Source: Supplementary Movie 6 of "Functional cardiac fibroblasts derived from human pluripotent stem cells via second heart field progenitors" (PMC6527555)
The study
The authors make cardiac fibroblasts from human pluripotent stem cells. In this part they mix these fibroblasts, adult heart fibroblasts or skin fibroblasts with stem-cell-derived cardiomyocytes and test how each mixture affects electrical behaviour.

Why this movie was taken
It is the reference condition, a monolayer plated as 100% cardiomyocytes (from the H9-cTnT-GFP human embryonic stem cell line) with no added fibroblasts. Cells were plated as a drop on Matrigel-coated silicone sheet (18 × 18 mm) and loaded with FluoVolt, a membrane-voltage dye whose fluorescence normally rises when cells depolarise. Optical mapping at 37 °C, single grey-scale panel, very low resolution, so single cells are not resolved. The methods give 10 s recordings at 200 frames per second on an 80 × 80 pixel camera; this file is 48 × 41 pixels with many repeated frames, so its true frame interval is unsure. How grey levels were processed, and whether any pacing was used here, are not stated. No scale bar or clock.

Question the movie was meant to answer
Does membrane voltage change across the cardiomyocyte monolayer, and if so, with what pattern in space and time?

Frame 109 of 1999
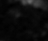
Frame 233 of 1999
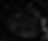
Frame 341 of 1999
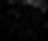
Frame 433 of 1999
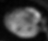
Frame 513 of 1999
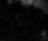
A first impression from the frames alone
Lower-right cells lag each right-side wave further, then skip a cycle, as in Wenckebach-like block or modulated parasystole. Seen from noted onsets: the lower patch (242, 463, 684, 916, 1151) follows the most recent clearly earlier right-side wave (167, 371, 572, 770, 970) by about 75, 92, 112, 146 and 181 frames. It then makes no extra firing for the next wave near 1168, and resumes at 1380, 1608 and 1821, about 12, 42 and 60 frames after that side's onsets. Its own interval varies from about 205 to 235 and back to 213, staying near the sheet's 230–235 through mid-movie, when it sits about 98 frames after each upstroke. Established: progressive delay with a dropped response marks conduction near failure, and phase-dependent intervals mark a weakly modulated pacemaker. Inference: the patch may be pulled by both the sheet and the right margin. Two unlinked clocks would also slip like this, but would not by themselves predict the varying interval.

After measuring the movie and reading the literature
Edge island of heart cells keeps own rhythm
In one recording, a small island of heart cells at the edge of the culture keeps beating on its own clock and slips once past its neighbour rather than following it, while its clock speed changes by about a tenth in a way that could be weak pulling by that neighbour but cannot be proved from a single pass.

Around the bright sheet of this control lie dim islands that fire on their own. The sheet beats every 231-236 file frames, the top group every 200-204, the right margin every 191-203. One lower-right island, L, beats nine times, at intervals of 207, 219, 221, 231, 234, 230, 229 and 214 frames. The first reader's onsets and varying interval are right: pixels within L agree to about a frame, and unmixing neighbours' light changes little.

What cannot be decided comes first. The cause of the varying interval needs many laps, or a neighbour silenced; this file has one lap and eight intervals, and my statistical test was inconclusive.

The Wenckebach reading fails. L's lag behind the right margin runs through a whole cycle (53 to 193 frames, then 21 and 39), with no reset; on three of nine beats L leads the next wave, and its size holds on nine of nine. Two of eight beats have no preceding wave outside L's refractory time, so they need another source, most simply L's own pacemaker. The other six follow such a wave, and alone could be very late responses, but their delay shrinks one for one with later arrival, much as a free clock's would. Nor do L's three latest beats in the right margin's cycle capture that margin. I infer an automatic, protected focus. The 'skip' is one lap.

Is it modulated? The two cycles with only an early right-margin wave last 230-234 frames; four of six with a wave in the gap are 11-25 frames shorter than that, and two, with waves at 107 and 208 frames, are not. Late shortening is the human stem-cell rule (PMC12900431). Five other pairs in the same dish slip about one lap and show almost no phase dependence (r2 0.02-0.17, against 0.80). Against it, a quadratic drift explains 92%, the more distant top group fits as well (83%), a 254-frame arbitrary clock fits 89%, and smooth random drift matches in 10-21% of trials. Two near-equal wave times give intervals 12 frames apart. The sheet does worse (58%), despite a lag that stalls at 99-102 frames for four beats. Light spread hides any small coupling step.

None of five other movies shows a testable counterpart. The paper calls these cultures uniform; Fig. 10b runs one line through the sheet, and the supplement passages found say nothing of edge foci. What remains new is one spontaneous example of a known kind. Times are in file frames, as the true interval is unsure.

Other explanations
1) Wenckebach-like block (<5%). For: lag grows over several waves; 6 of 8 beats do follow an R2 wave in the gap. Against: 2 of 8 beats have no such wave; 3 of 9 beats lead the coming wave; no reset; amplitude kept on 9 of 9.
2) Unlinked clocks with L drifting on its own (about 45%). For: quadratic trend fits best (0.92); surrogates pass; R1 (203 to 191) and T2 (first interval 244) also wander. Against: L's SD of 9.4 is over twice that of any other patch with measurable timing.
3) Sheet-driven near-locking (about 15%). For: lag of 99-102 frames held for four beats. Against: r2 0.58 only; upstrokes at +137 and +140 go with 229 and 214 frames, and +79 with the shortest interval, opposite to the usual rule; phases span only 0.26 cycle, so this is weakly tested.
4) Optical crosstalk making the timing (<3%). For: R2 light reaches L's pixels (1-6 grey levels). Against: L's own step is 38-46, separate spot, same times after unmixing.
5) Repeated frames, splice, bleaching (<2%). Kept frames differ in 498 of 499 steps; sheet and T1 timing stay regular.

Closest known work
PMC12900431 (opened in part), nearest: phase response curves of human iPSC-cardiomyocyte spheroids to imposed optogenetic stimuli, then a modulated-parasystole model of patients. Same: late stimuli shorten the cycle, early ones do little or lengthen it; parasystole framework. Different: imposed stimuli and full phase sampling. Left as new here: only a spontaneous, unpaced example beside other islands in a cardiomyocyte-only control dish, with modulation unproved.
PMC7552607 (opened in passages): attached chick heart fragments beat independently, then partly, then fully synchronise. Different: chick, motion imaging, hours.
PMC4452796 (opened in passages): more spontaneous activation sites in rat monolayers on PDMS than glass. Different: number and stability of sites; no slipping focus in the passages read.
PMC5644204 (not opened; search result only): arrhythmia mechanisms in co-culture.

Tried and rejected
Wenckebach: rejected on 2 of 8 beats without a preceding wave in the gap, 3 of 9 leading beats and no reset. Crosstalk: 3-5 component unmixing left onsets unchanged. Phase fits for L: sheet 0.58, R2 0.80, T1 0.83, T2 0.56, top-right spot 0.55; time quadratic 0.92, so no driver is singled out. T2 by sheet gives 0.86 but over 0.06 cycle, so it is meaningless. Surrogates: white noise matches the R2 fit in 2%, smooth drift in 10-21%. Subthreshold step in L: 1-6 grey levels, not separable from light spread. For the top-right spot, alternate late detections that bled in from elsewhere were dropped by hand before a check. Bottom-edge patch too dim. 7a edge spots too brief.

